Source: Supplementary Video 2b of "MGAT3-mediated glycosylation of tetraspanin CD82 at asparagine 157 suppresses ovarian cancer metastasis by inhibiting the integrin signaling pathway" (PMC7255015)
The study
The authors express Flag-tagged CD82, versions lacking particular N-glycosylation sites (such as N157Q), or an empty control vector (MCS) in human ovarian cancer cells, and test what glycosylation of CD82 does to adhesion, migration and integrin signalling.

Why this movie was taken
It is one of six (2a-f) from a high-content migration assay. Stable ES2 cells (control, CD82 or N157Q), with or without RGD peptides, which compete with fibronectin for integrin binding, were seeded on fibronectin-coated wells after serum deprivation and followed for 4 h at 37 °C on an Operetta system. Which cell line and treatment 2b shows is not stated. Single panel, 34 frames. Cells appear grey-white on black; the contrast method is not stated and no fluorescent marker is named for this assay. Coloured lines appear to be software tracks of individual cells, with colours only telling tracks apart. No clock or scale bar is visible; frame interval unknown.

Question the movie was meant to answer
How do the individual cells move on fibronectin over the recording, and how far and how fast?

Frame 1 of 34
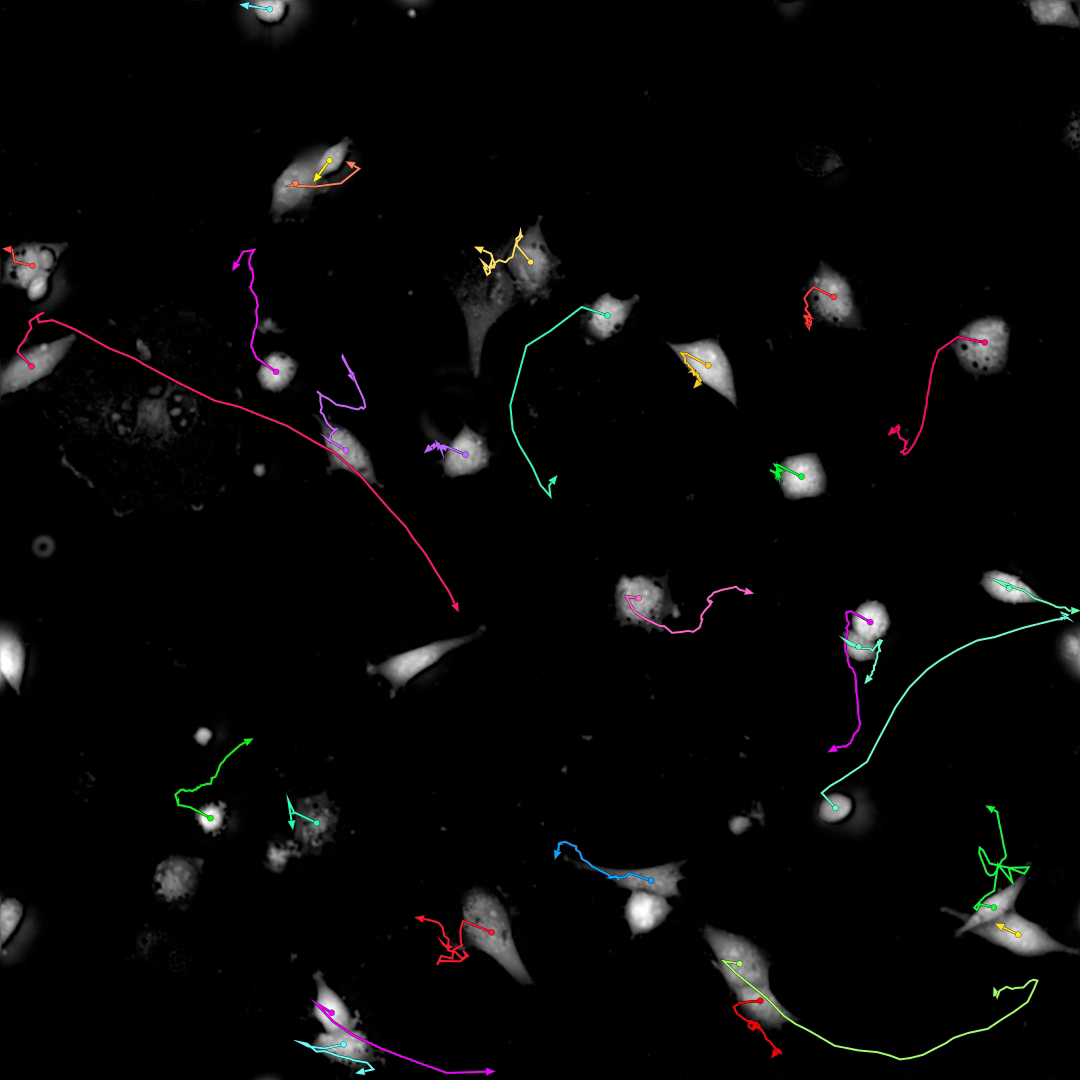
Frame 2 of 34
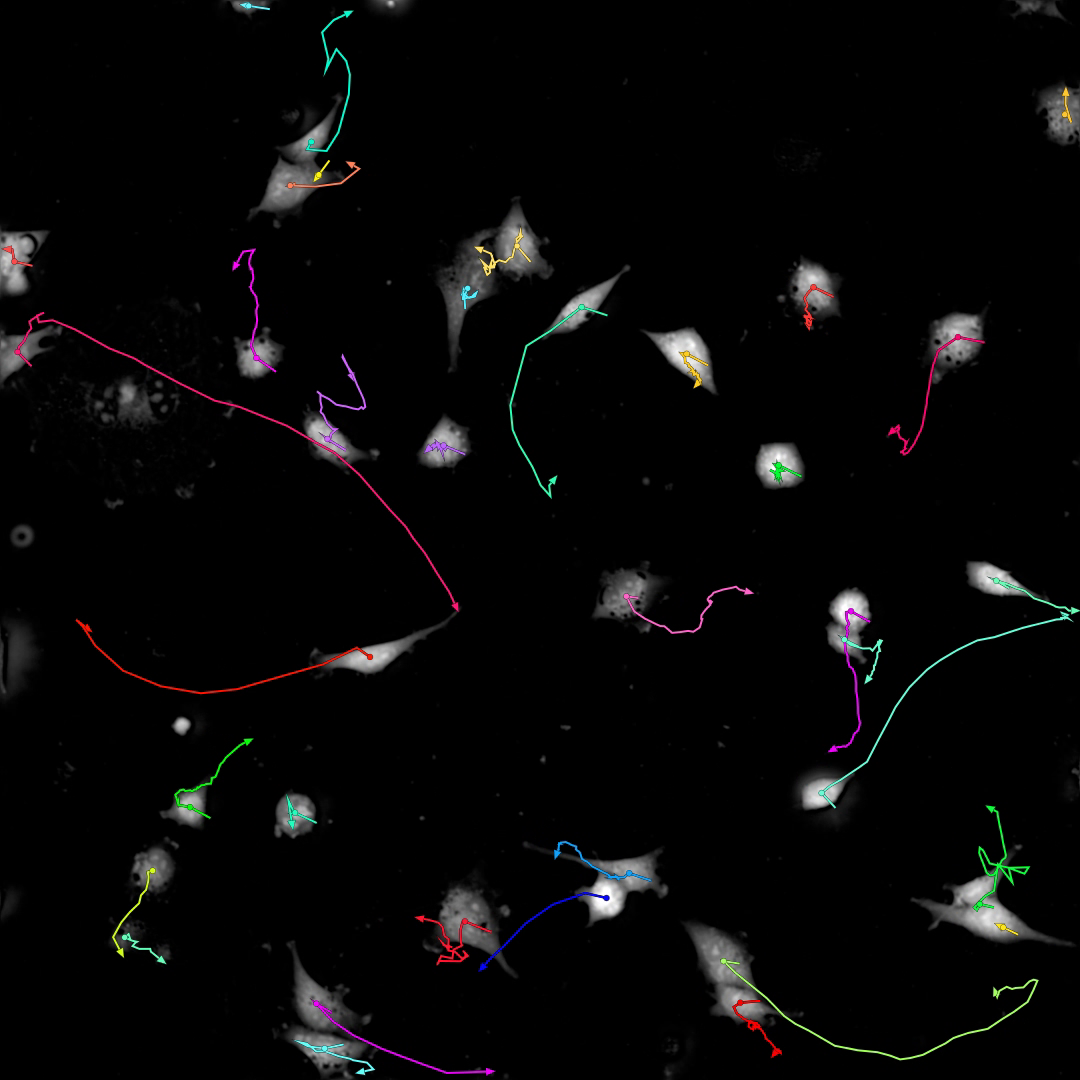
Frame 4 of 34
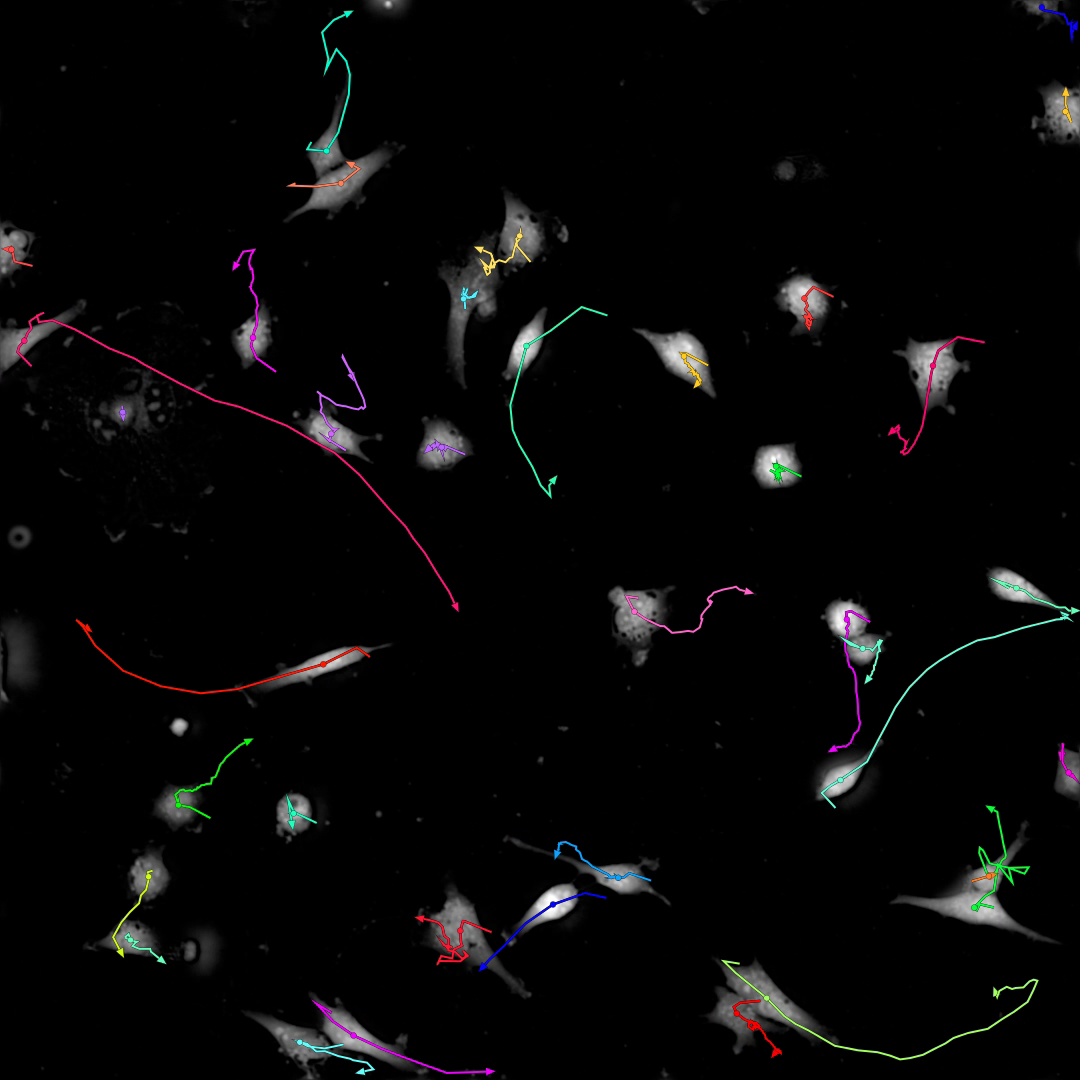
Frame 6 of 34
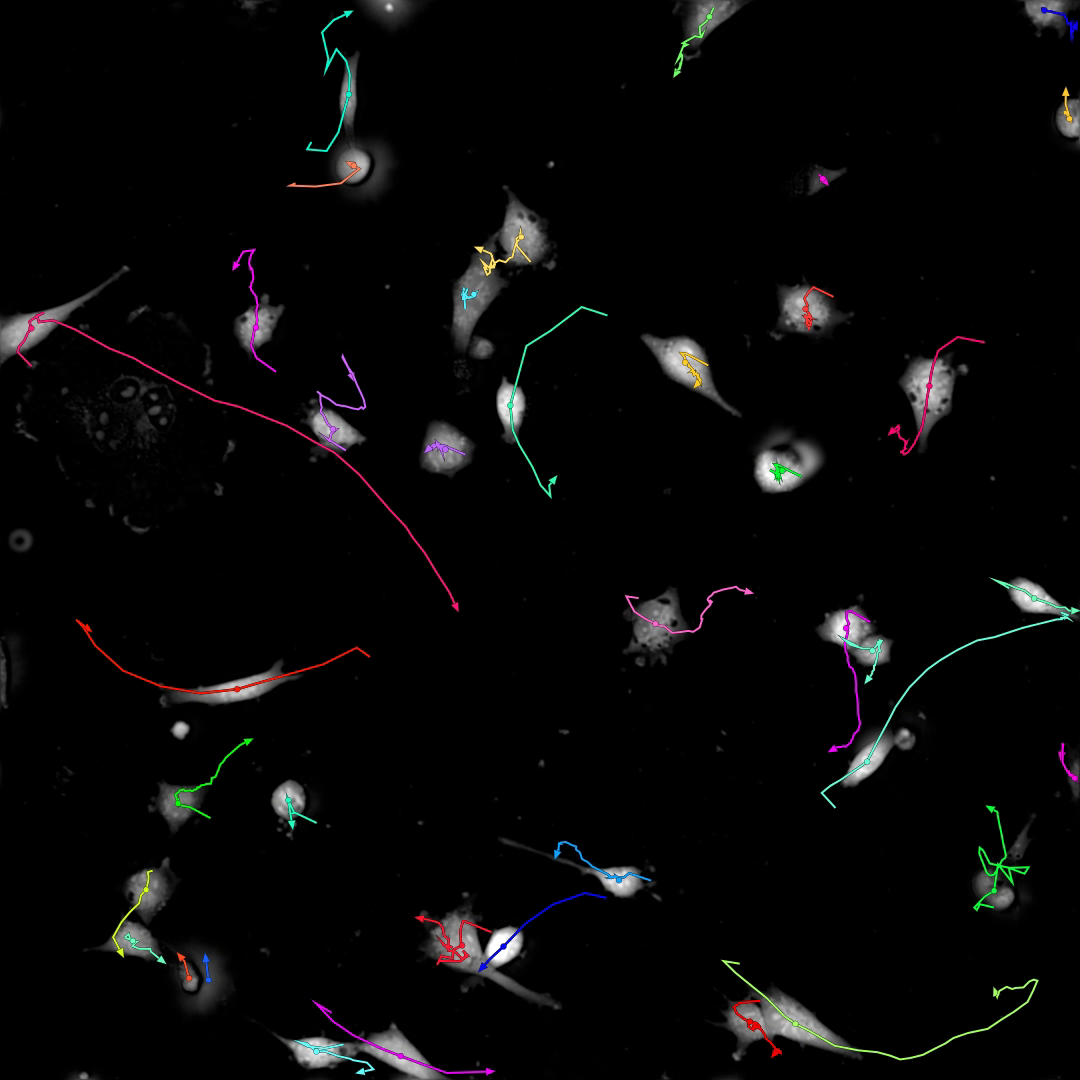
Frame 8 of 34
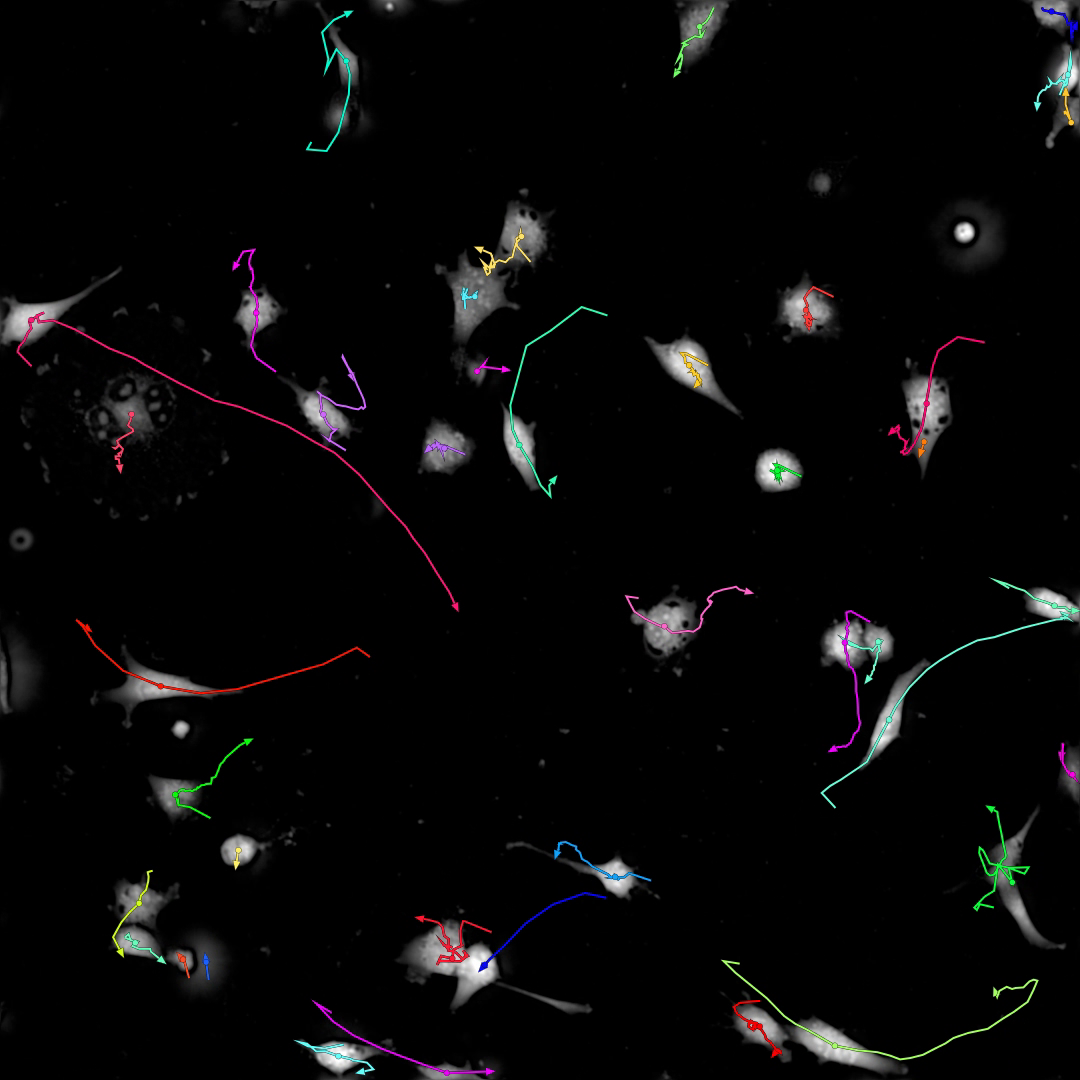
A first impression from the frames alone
Large dark vacuole-like compartments build up in slow cells while fast spindles stay nearly free of them. Seen: small dark spots early become large round ones. In the right-hand cell they are prominent from about frame 16, when its travel stops. The cell right of centre goes from small spots (frames 1-7) to many large ones (from about frame 12) while only creeping. The migrating spindles show few. My earlier notes found a lower dark-spot fraction in companion movie 2a. Known: integrins recycle through endosomes, and macropinosome or endolysosome swelling can vacuolate cells. Inference: blocked membrane or integrin recycling could both swell compartments and remove the supply of new front adhesions. General stress, or reduced travel simply making vacuoles easier to see, could also explain it.

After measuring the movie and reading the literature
Vacuoles common in fields of poorly gripping cells
In one field each, ovarian cancer cells carrying CD82 (12 of 24 image crops) or treated with a grip-blocking peptide (20 of 71) often held large dark bubble-like compartments, against 1 of 48 crops of freely gripping cells, but in two followed cells the bubbles grew after or without a slowdown, so they are unlikely to be its cause there.

Missing tests come first: there are no replicate wells, no marker for the compartments, and no population-wide timing test, so cause is open.

ES2 cells in this movie carry real dark, round compartments that move with the cell and change size over many frames. The supplement identifies the movie as CD82-expressing cells on fibronectin.

Of three vacuolated cells followed, two filled clearly: the right-hand cell from a dark fraction of 0.07 to 0.25 and a lower-left cell from 0.005 to 0.22. The central cell was already vacuolated in frame 1 and rose only from 0.14 to 0.20. Two long-travelling spindles looked almost clear. A general build-up is not supported: about a third of cells are vacuolated at the start and at the end, and 7 of 19 long tracks rise while 6 fall. A general link to low speed is weak: none by the automatic measure, p=0.09 by eye in this movie, and none in 2f (p=0.95).

Timing in two cells speaks against vacuoles causing arrest. The right-hand cell had on average halved its speed before its main enlargement, despite one long step at frame 12. The lower-left cell filled while creeping and then moved faster. Two cells cannot settle the order for all.

The companion movies are more informative. Clear vacuoles were scored in 12/24 CD82, 1/24 control and 0/24 N157Q crops; with RGD peptide, in 5/23 control, 8/24 CD82 and 7/24 N157Q crops. The automatic measure separates the same two low movies from the other four, and blur or dimming alone does not remove the gap. This resembles the paper's adhesion and velocity plots (Fig 4C, F). My reading, untested, is that poor grip on fibronectin leaves cells prone to swollen compartments without needing CD82. Against it, the control contrast with RGD is not significant (p=0.10), and the CD82 field tends to exceed the RGD fields (p=0.08), which grip alone does not predict. Each condition is one field, and stress in the debris-rich wells is a serious rival.

I found no mention of vacuoles in the searched text, Figures 2 and 4, or the supplement text; other figures were not opened. The nearest paper opened describes vacuoles by a macropinocytosis-like route after matrix loss and actin disruption, reversed on reattachment. Earlier CD82 work saw large RhoA vesicles in mock rather than CD82 cells. What is left as new is the pattern across these six fields: a new case of a known kind, worth a replicate with dextran and LAMP1.

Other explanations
(1) General stress or poor health of particular wells (trypsin, 8 h serum deprivation, debris): about 33%. For: rounded and floating cells plus debris in 2b and 2d-f, vacuoles from frame 1. Against: followed vacuolated cells stay attached and motile; 2a and 2c had the same described handling and are almost clear. Not excluded, because there is one field per condition.
(2) Visibility: compact still cells show vacuoles better: about 13%. For: 2a/2c are less sharp (2.4-2.6 v 3.7) and their cells longer. Against: blur or dimming alone does not bring 2b to 2a; shape does not separate vacuolated from clear cells in the slow movies (1.71 v 1.84, p=0.32), although it does when all six are pooled (1.71 v 1.99, p=0.03); the lower-left cell goes from clear to vacuolated at similar area.
(3) First reader's idea, blocked membrane or integrin recycling swells compartments AND starves the front: about 8%. For: CD82 is reported to promote integrin endocytosis (cited in PMC7255015 and PMC3522597), and the CD82 field has the highest count. Against: timing in 2 cells; RGD-treated MCS (5/23) and N157Q (7/24) also show vacuoles, so CD82 overexpression is not required.
(4) Overlay or video artefact: about 1%; holes persist and move with cells.

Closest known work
Nearest opened: PMC11542918 (eLife 2024; passages read). Matrix detachment plus F-actin disruption makes normal epithelial cells form macropinocytosis-like vacuoles that fuse into one giant vacuole; adherent or Matrigel-treated cells do not, and vacuoles break up on reattachment. Same: poor matrix engagement goes with vacuoles. Differs: actin drug, suspension, one giant vacuole; here attached cancer cells with several vacuoles, some growing after attachment. Left as new: several vacuoles in attached ES2 cells, in the CD82 and RGD fields but not the MCS or N157Q fields.
PMC3522597 (PLoS One 2012; passages read): CD82 impairs protrusion and actin; cites CD82 speeding integrin endocytosis; large RhoA-positive vesicles in MOCK cells, barely in CD82 cells, which is opposite in sign with a different readout.
Abstracts only: PMC4329815 (macropinosome traffic and vacuolation), PMC10825694 (TRPML1, beta1-integrin traffic, migration), PMC9828285 (CD82 palmitoylation and EGFR recycling).
Searches on CD82/tetraspanin and RGD vacuolation returned no direct report; they cover titles and abstracts only.

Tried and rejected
First segmentation run returned no output. The first detector loses rim vacuoles and flickers (right cell 0.23 to 0.03 from f18 to f19), so single-cell curves use a closed outline, which can include notches at the cell edge. The first detector also marks gaps between touching cells and halos, hence shuffled eye scoring of 143 crops. That scoring was not fully blind: I had seen the movies and track colours remain; 17 uncertain crops were scored as not vacuolated; the same cell may appear at frames 4 and 28. In a check the 'orange spindle' seed landed on the lower-left cell and the 'red spindle' seed on the late orange one; spindles were re-measured in a check. The pooled all-movie speed difference (2.7 v 7.0 px/frame) is confounded by condition and not used. Change over time in other movies is mixed: long tracks up/down 5/1 in 2d, 5/3 in 2e, 3/4 in 2f, 1/2 in 2a, 0/0 in 2c. An earlier draft said the automatic and eye measures give the same order; they agree on the two low and four higher movies, not on order among the RGD movies.

